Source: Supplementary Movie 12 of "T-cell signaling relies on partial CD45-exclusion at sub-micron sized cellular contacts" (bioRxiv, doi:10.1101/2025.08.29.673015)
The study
The authors film human primary CD8+ T cells landing on monolayers of live U-2 OS osteosarcoma cells that present a TCR ligand, and follow adhesion and signalling proteins where the two cells touch.

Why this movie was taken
It is one of a set following individual signalling proteins during contact. The T cell expresses the membrane-anchored kinase Lck fused to HaloTag (JF646 dye). According to the text, the target cells express ICAM-1 and present a high density (about 60 per µm²) of the bispecific ligand N-Med ImmTAC, which binds CD3 on the T cell. The target cells also express CD58-HaloTag (JF549 dye), which binds CD2 on T cells; its local accumulation is used as the marker of close contacts. Panels, left to right: CD58 (grey), Lck (grey), overlay (CD58 cyan, Lck red). Spinning-disk confocal; probably maximum-intensity projections with a 5 µm scale bar, as in the companion movies (full legend not seen). Printed clock 00:00 to 07:20, taken as min:s.

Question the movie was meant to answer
How is Lck distributed over the T cell relative to the CD58-marked contacts, and does this change with time?

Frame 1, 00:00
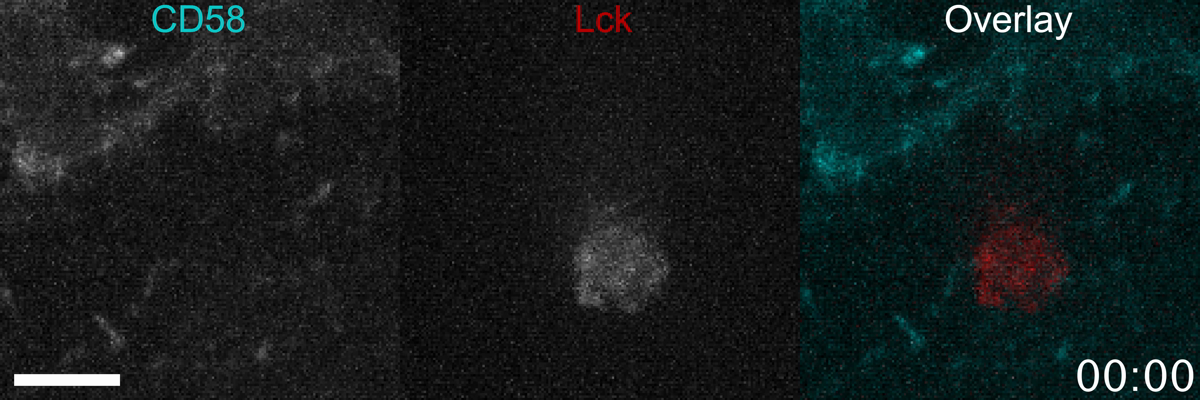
A CD8+ T cell sits over a U-2 OS target cell but has not yet built a close contact that CD58 can report. Lck is evident over a compact footprint about 4–5 µm wide (taking the bar as 5 µm), while CD58 is no brighter beneath it than in the surrounding target membrane. CD58 is instead enriched in short streaks and a broad band away from the T cell, probably microvilli and folds or edges of target cells, where stacked membrane raises the signal without any binding.

Lck is held on the inner leaflet of the T-cell membrane by lipid anchors. It phosphorylates the ITAMs of the TCR–CD3 complex once the receptor is engaged, here through the ImmTAC that bridges to CD3. CD2 binding to CD58 holds the membranes roughly 14 nm apart, a gap known from other work to suit TCR engagement and to disfavour the large phosphatase CD45. CD58 diffuses in the target membrane, so it should be trapped wherever CD2 binds it.

Lck is grainy and slightly brighter along one flank, with faint wisps at one edge that may be thin protrusions or out-of-focus membrane. The movie will test whether Lck concentrates at CD58-marked contacts or stays spread over the cell surface.

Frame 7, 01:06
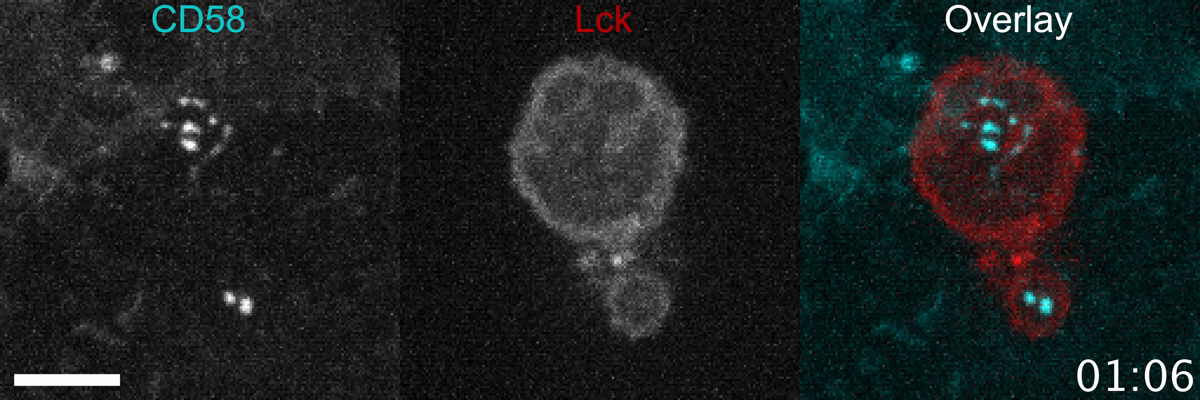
The T cell spreads and then drives its body forward over its first CD58-marked close contacts. By 00:22 it has extended a ruffled, Lck-bearing front while CD58 beneath stays flat, so broad apposition alone did not trap it. Faint CD58 streaks appear under the fingered front at 00:44. By 01:06 they have given way to bright puncta and short arcs, presumably CD2-bound, with two more under a small rear lobe, probably the uropod.

Within those last 22 s the front does not withdraw. Its edge advances by nearly 1 µm, while the body moves almost 4 µm into the fingered region and fills it as a smooth sphere 8–9 µm across, joined to the rear lobe by a narrow neck. Contraction at the neck or rear could have squeezed it forward, but part of the change may be the body settling into the imaged depth. No signalling is reported here.

Lck does not follow CD58: the brightest puncta have no matching Lck peak, with at most a weak patch near one arc. Its rim is probably side membrane seen edge-on, not recruitment. The initial 4–5 µm footprint was probably only part of the cell, still arriving.

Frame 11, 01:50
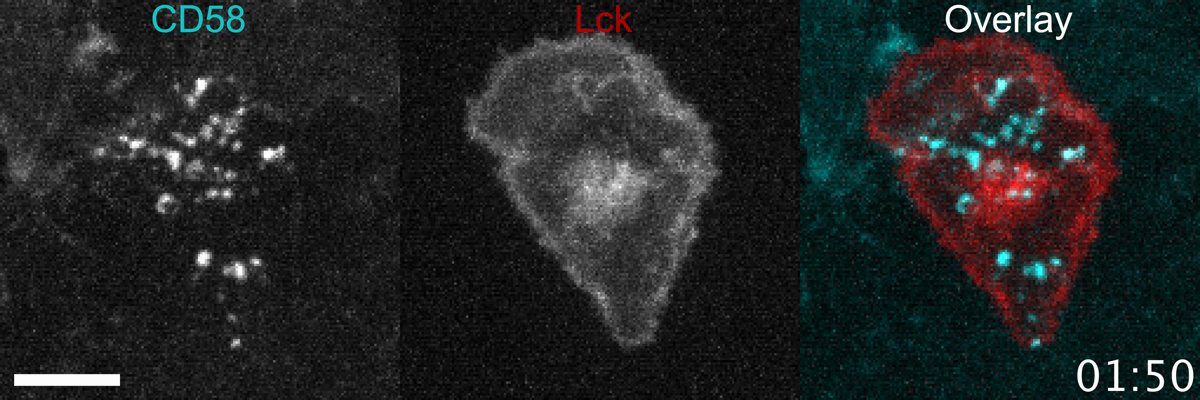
The T cell leaves its rounded shape and spreads again, multiplying its close contacts from about a dozen CD58 puncta to about forty. By 01:28 the body has broadened and the neck to the rear lobe has widened; by 01:50 both form one teardrop about 15 µm long and 12 µm wide. The rear pair of CD58 spots persists and gains neighbours. Contacts stay small and separate, some ring-like, suggesting that membrane tips touch down individually. Small CD2-stabilised contacts made by T-cell microvilli are known from model surfaces (PMC10036606).

A diffuse Lck pool appears near the neck by 01:28, then lies about 2 µm closer to the main contact cluster. It is probably recycling endosomes around the centrosome; other T cells hold an endosomal Lck pool that recycles to the synapse (PMC6616304), though folded neck membrane could contribute. It does not match the CD58 pattern: a few puncta overlie it, but most bright ones lack an Lck peak. A flank patch coincides with CD58 at 01:28, then fades.

The smooth sphere was therefore a brief stage, not a lasting rounding.

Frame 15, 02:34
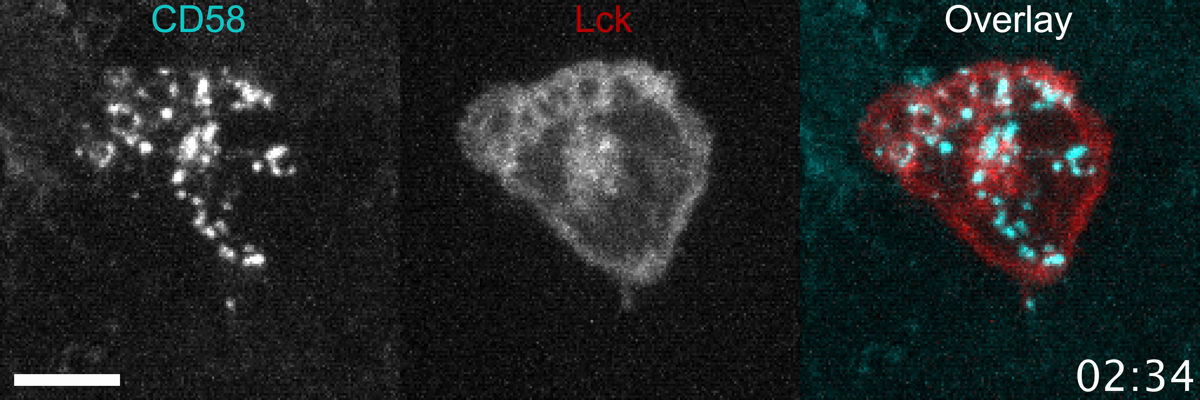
The T cell pulls in its rear and consolidates contacts toward its front and centre. The teardrop shortens from about 15 to 11 µm, mostly between 02:12 and 02:34, leaving a thin tail. Its CD58 spot moves forward about 2 µm with it, so this contact is dragged rather than left behind, probably by actomyosin contraction.

CD58 streaks and small puncta fill the front by 02:12, then sharpen into rings and brighter spots. Central puncta gather into a dense cluster, and a curved chain of contacts extends from it toward the rear.

Lck forms a lattice at the front with dark gaps of about 1 µm, some bordered by CD58 rings. This is the closest local match so far: Lck is typically 10–20% brighter at a contact than just around it, and about a third of contacts sit on a clear local Lck peak, against a tenth expected by chance. The match is weak, and both labels would brighten where interlocking membrane folds are seen edge-on, so it need not mean recruitment. The diffuse Lck pool shifts about 1 µm forward by 02:12 and then stays, now overlapping the central cluster yet broader than it, as expected of endosomes above a contact. Most bright CD58 spots elsewhere still lack Lck peaks.

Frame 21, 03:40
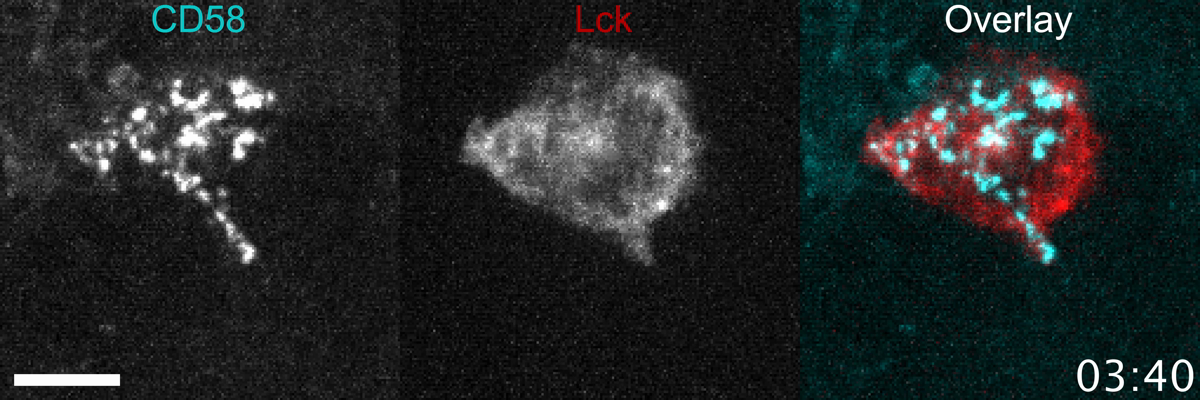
The T cell keeps withdrawing its rear while merging scattered close contacts into fewer, larger ones. Its main rear edge moves nearly 2 µm forward, about half of that by 02:56, but the CD58 cluster there barely shifts, so the membrane around it narrows into a short tail. Unlike the contact dragged earlier, this one holds its ground, probably because many CD2–CD58 bonds (and perhaps LFA-1–ICAM-1) resist contraction. The older thin tail and its CD58 spot are gone by 02:56.

On one flank, several CD58 spots fuse by 02:56 into a compact patch that moves about 1.5 µm inward, then opens into an arc. This fits transport by centripetal actin flow. The front lobe narrows to a point and its Lck lattice largely disappears, as expected if the lattice was folded membrane.

The modest local match between Lck and contacts persists to 03:18 and then falls close to chance by 03:40. The Lck pool still overlaps the central cluster, but the merged flank patch gains no matching Lck peak. The brightest new Lck spots lie along the CD58-poor flank, probably in folds or vesicles, arguing against general enrichment at contacts.

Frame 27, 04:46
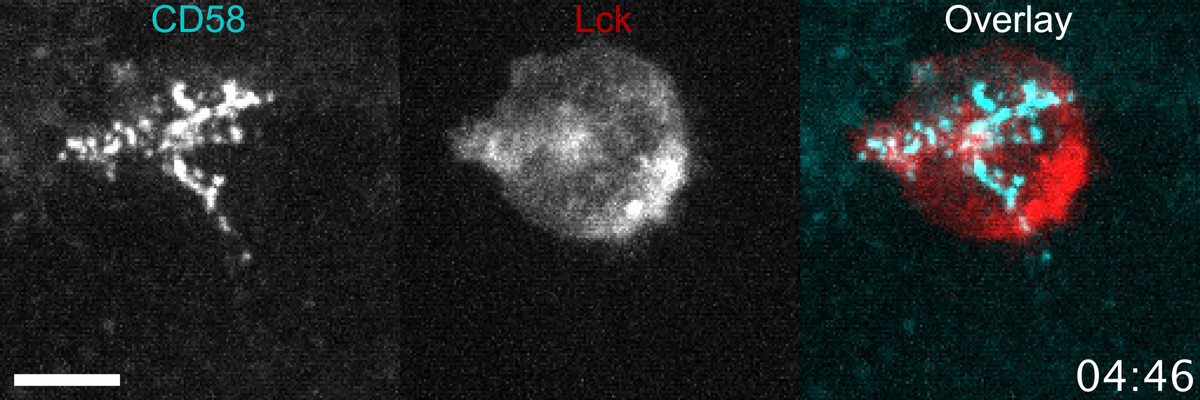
The T cell pulls in its short tail and rounds up to about 9 µm, keeping a small front knob, while its scattered contacts join into strands. The anchored rear contact now yields: by 04:02 most of its CD58 has moved about 1 µm inward, and a faint spot stays behind where the tip was, briefly linked by a thin Lck fibre. Sustained contraction probably broke or dragged most of the bonds there. Rear CD58 spots fuse into a line, and by 04:46 a bar joins the flank patch to the central cluster, consistent with continued centripetal flow.

Lck instead builds a broad rear crescent, 4–5 µm long, strongest from 04:24, where CD58 is almost absent. It is too wide and one-sided to be just an edge-on rim; probably it is membrane folded up during tail retraction, or vesicles, rather than signalling-driven recruitment. The central pool still overlaps the contacts, but Lck's main peak now lies away from them. A dim ruffle bulges from the opposite flank by 04:24 without new CD58 contacts.

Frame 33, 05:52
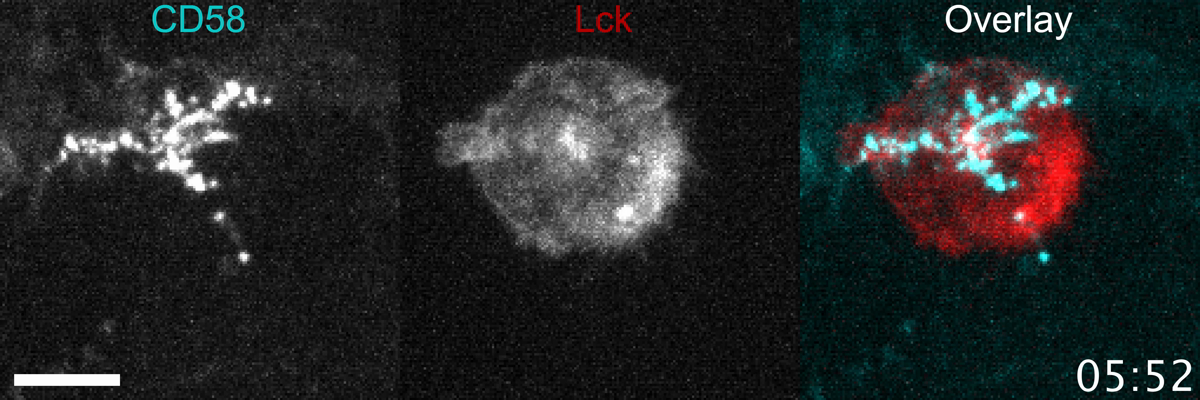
The T cell barely travels and stays rounded, while its close contacts condense into strands that radiate from a central hub. Scattered CD58 spots under the front knob draw into nearly single file, and spots beside the hub join into a short spoke. The rear-facing strand shortens by about 1 µm and its link to two outer spots breaks. This fits continued centripetal pull, although the far flank tip barely moves, so some contacts still resist it.

The outermost CD58 spot stays just beyond the T cell's visible edge and brightens, with a faint line back to the cell. Faint Lck lies there too, above the haze around the rest of the rear edge, so a thin T-cell retraction fibre with CD2 still bound probably holds it.

The central Lck pool tightens into a slightly brighter focus over the hub by 05:52, as expected of endosomes gathered at the centrosome, though local membrane enrichment is possible. The outer strands still lack matching Lck. One rear CD58 spot now nearly coincides with a bright Lck spot, but the surrounding crescent, somewhat dimmer, remains CD58-poor. The opposite rear flank bulges by 05:30, reaching nearly 2 µm by 05:52 as the far-side ruffle disappears; it gains no contacts, so the body shifts over fixed anchors.

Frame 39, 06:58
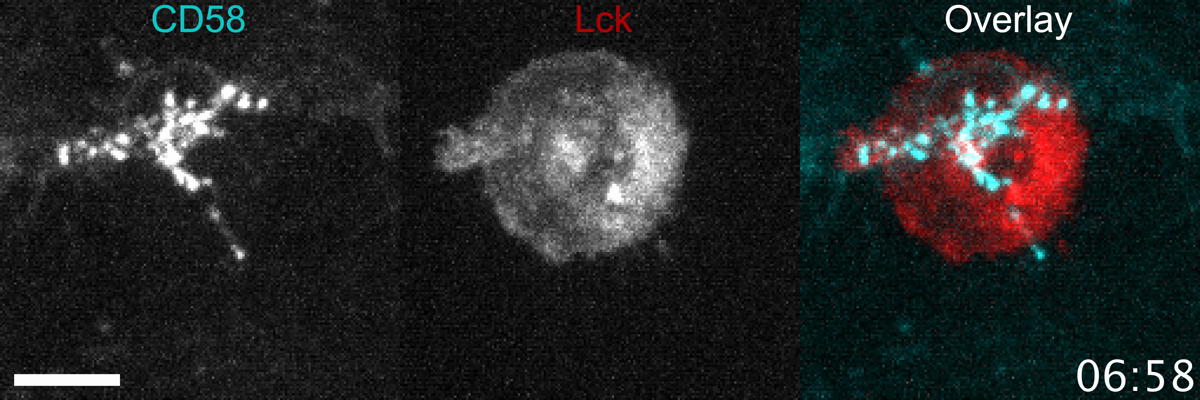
The T cell holds its rounded shape, about 10 µm across, and keeps tightening its close contacts around the hub. By 06:14 CD58 clusters along the rear-facing strand fuse into one bar, and by 06:58 the short spoke beside the hub has largely folded into its neighbour. CD58-bright area falls by about a tenth. The outer tips shift inward by no more than about 0.3 µm, so contraction now mostly rearranges contacts near the centre while peripheral bonds hold. CD58 forms a brighter, more continuous thread between the two outer rear spots, supporting the idea of a thin tether, presumably with CD2 bound along it.

The bright Lck spot leaves the rear CD58 spot and moves about 1 µm toward the hub, while CD58 barely moves. The two therefore only crossed; the Lck is probably in a vesicle that drifts independently of the contacts. The central Lck focus stays over the hub and broadens slightly by 06:58 without losing brightness. Lck matches contacts modestly better at 06:36, then less well at 06:58, so any local association is unsteady. The Lck crescent remains CD58-poor and widens toward the hub, with a dim gap about 1–2 µm wide between them, perhaps an organelle excluding Lck.

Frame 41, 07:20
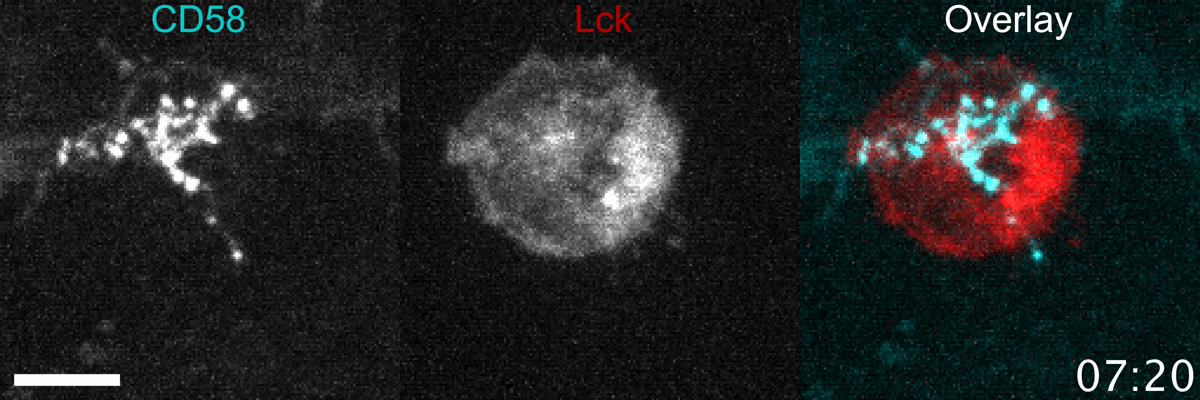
The T cell shifts its main body forward into the narrow neck behind the front knob, without growing or building new close contacts. The body's front moves about 0.6 µm and fills the neck, while the knob's tip draws back about 0.4 µm and the rear edge follows by roughly 0.3 µm. Projected area changes by only 1–2%, so this is redistribution of the body rather than renewed spreading. CD58 spots beneath the knob hardly move and the newly covered flanks gain none, so cytoplasm and upper membrane probably shift above existing CD2–CD58 anchors.

Close contacts rearrange rather than simply tighten: the hub's thick CD58 bars loosen into beads and a more open mesh. The far-flank strand loses its outermost bright spot, leaving only a faint trace near its neighbour, so that contact was probably pulled in or released. The rear-facing strand stays in place and the tether's end spot holds.

Lck remains spread over the cell. Its diffuse pool still partly overlaps the hub, while its crescent stays brightest where CD58 is sparse and encroaches on the dim gap. About a third of contacts again sit on a local Lck peak, a weak match like the one seen earlier. Across the movie, such enrichment is modest and intermittent, and a projection could hide small changes at the membrane.

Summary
The CD8+ T cell meets its target through many small close contacts, where CD2 presumably traps mobile CD58. Lck, anchored to its inner membrane, can phosphorylate TCR–CD3 once ImmTAC engages it. At 00:00 Lck shows the arriving cell, but CD58 is not enriched beneath it. The first CD58 puncta appear by 01:06, as the body moves forward over them as a smooth sphere. It then spreads, and by 01:50 holds about forty separate contacts beneath a teardrop about 15 µm long.

From 02:34 to 04:46 it withdraws its rear and its contacts merge, probably through actomyosin contraction and centripetal actin flow. CD58-bright area grows about sevenfold from 01:06 to a plateau near 04:00, then shrinks by about a quarter by the end. By 05:52 the cell is rounded over strands that radiate from a hub, with one CD58 spot left outside its edge. By 07:20 the body has shifted slightly forward without growing, and the hub has loosened into a mesh.

Lck stays cell-wide throughout, with a diffuse central pool from 01:28 and a rear crescent that builds from about 04:00. Signalling itself was not imaged.

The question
Lck is spread over the whole T cell, with no strong enrichment at, or exclusion from, CD58-marked contacts. A weak local match does come and go. From 02:12 to 03:18 Lck is typically 10–20% brighter at contacts than beside them, and about a third sit on a local Lck peak; by 04:02 this is at chance, and it returns at 06:36 and 07:20. Larger changes are unrelated to the contact pattern: a central pool forms and later overlaps the hub, and the brightest Lck gathers in a crescent where CD58 is sparse.

The movie answers partly. It argues against strong recruitment: in the companion ZAP70 movie, ZAP70 follows CD58 at least twice as closely. Lck likewise stayed evenly spread when CAR T cells touched targets (PMC13187322). But a probable projection mixes contact membrane with vesicles and upper membrane, and folded membrane could cause the weak match. Modest enrichment or depletion would need contact-plane imaging with a membrane reference. This is one cell.

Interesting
1. The T cell probably leaves a CD2-bearing retraction fibre on its target. A CD58 spot persists beyond the visible cell edge from 04:02 to 07:20, joined by a faint line. A thin Lck fibre reaches toward it at 04:02–04:24, and faint Lck recurs there later, which favours T-cell membrane over a target-cell protrusion alone. Such fibres might resist detachment or leave membrane behind. Labelling CD2 and T-cell membrane, then following detachment, would test this.

2. Lck builds a one-sided crescent, 5–6 µm long, away from the contacts (04:02–07:20). It could be membrane folded up during rear retraction, or an Lck-rich vesicle store. The asymmetry is clear, but its cause is uncertain. An inert membrane marker, endosome markers and z-stacks would separate these.

3. Close contacts condense into a branched hub rather than a smooth central disc, while Lck's diffuse pool comes to overlap it. Actin flow may gather the contacts as the centrosome brings endosomes nearby. Condensation is clear; the mechanism and the pool's identity are guesses. Imaging F-actin, centrosome and Rab11, with actin or myosin inhibition, would test them.

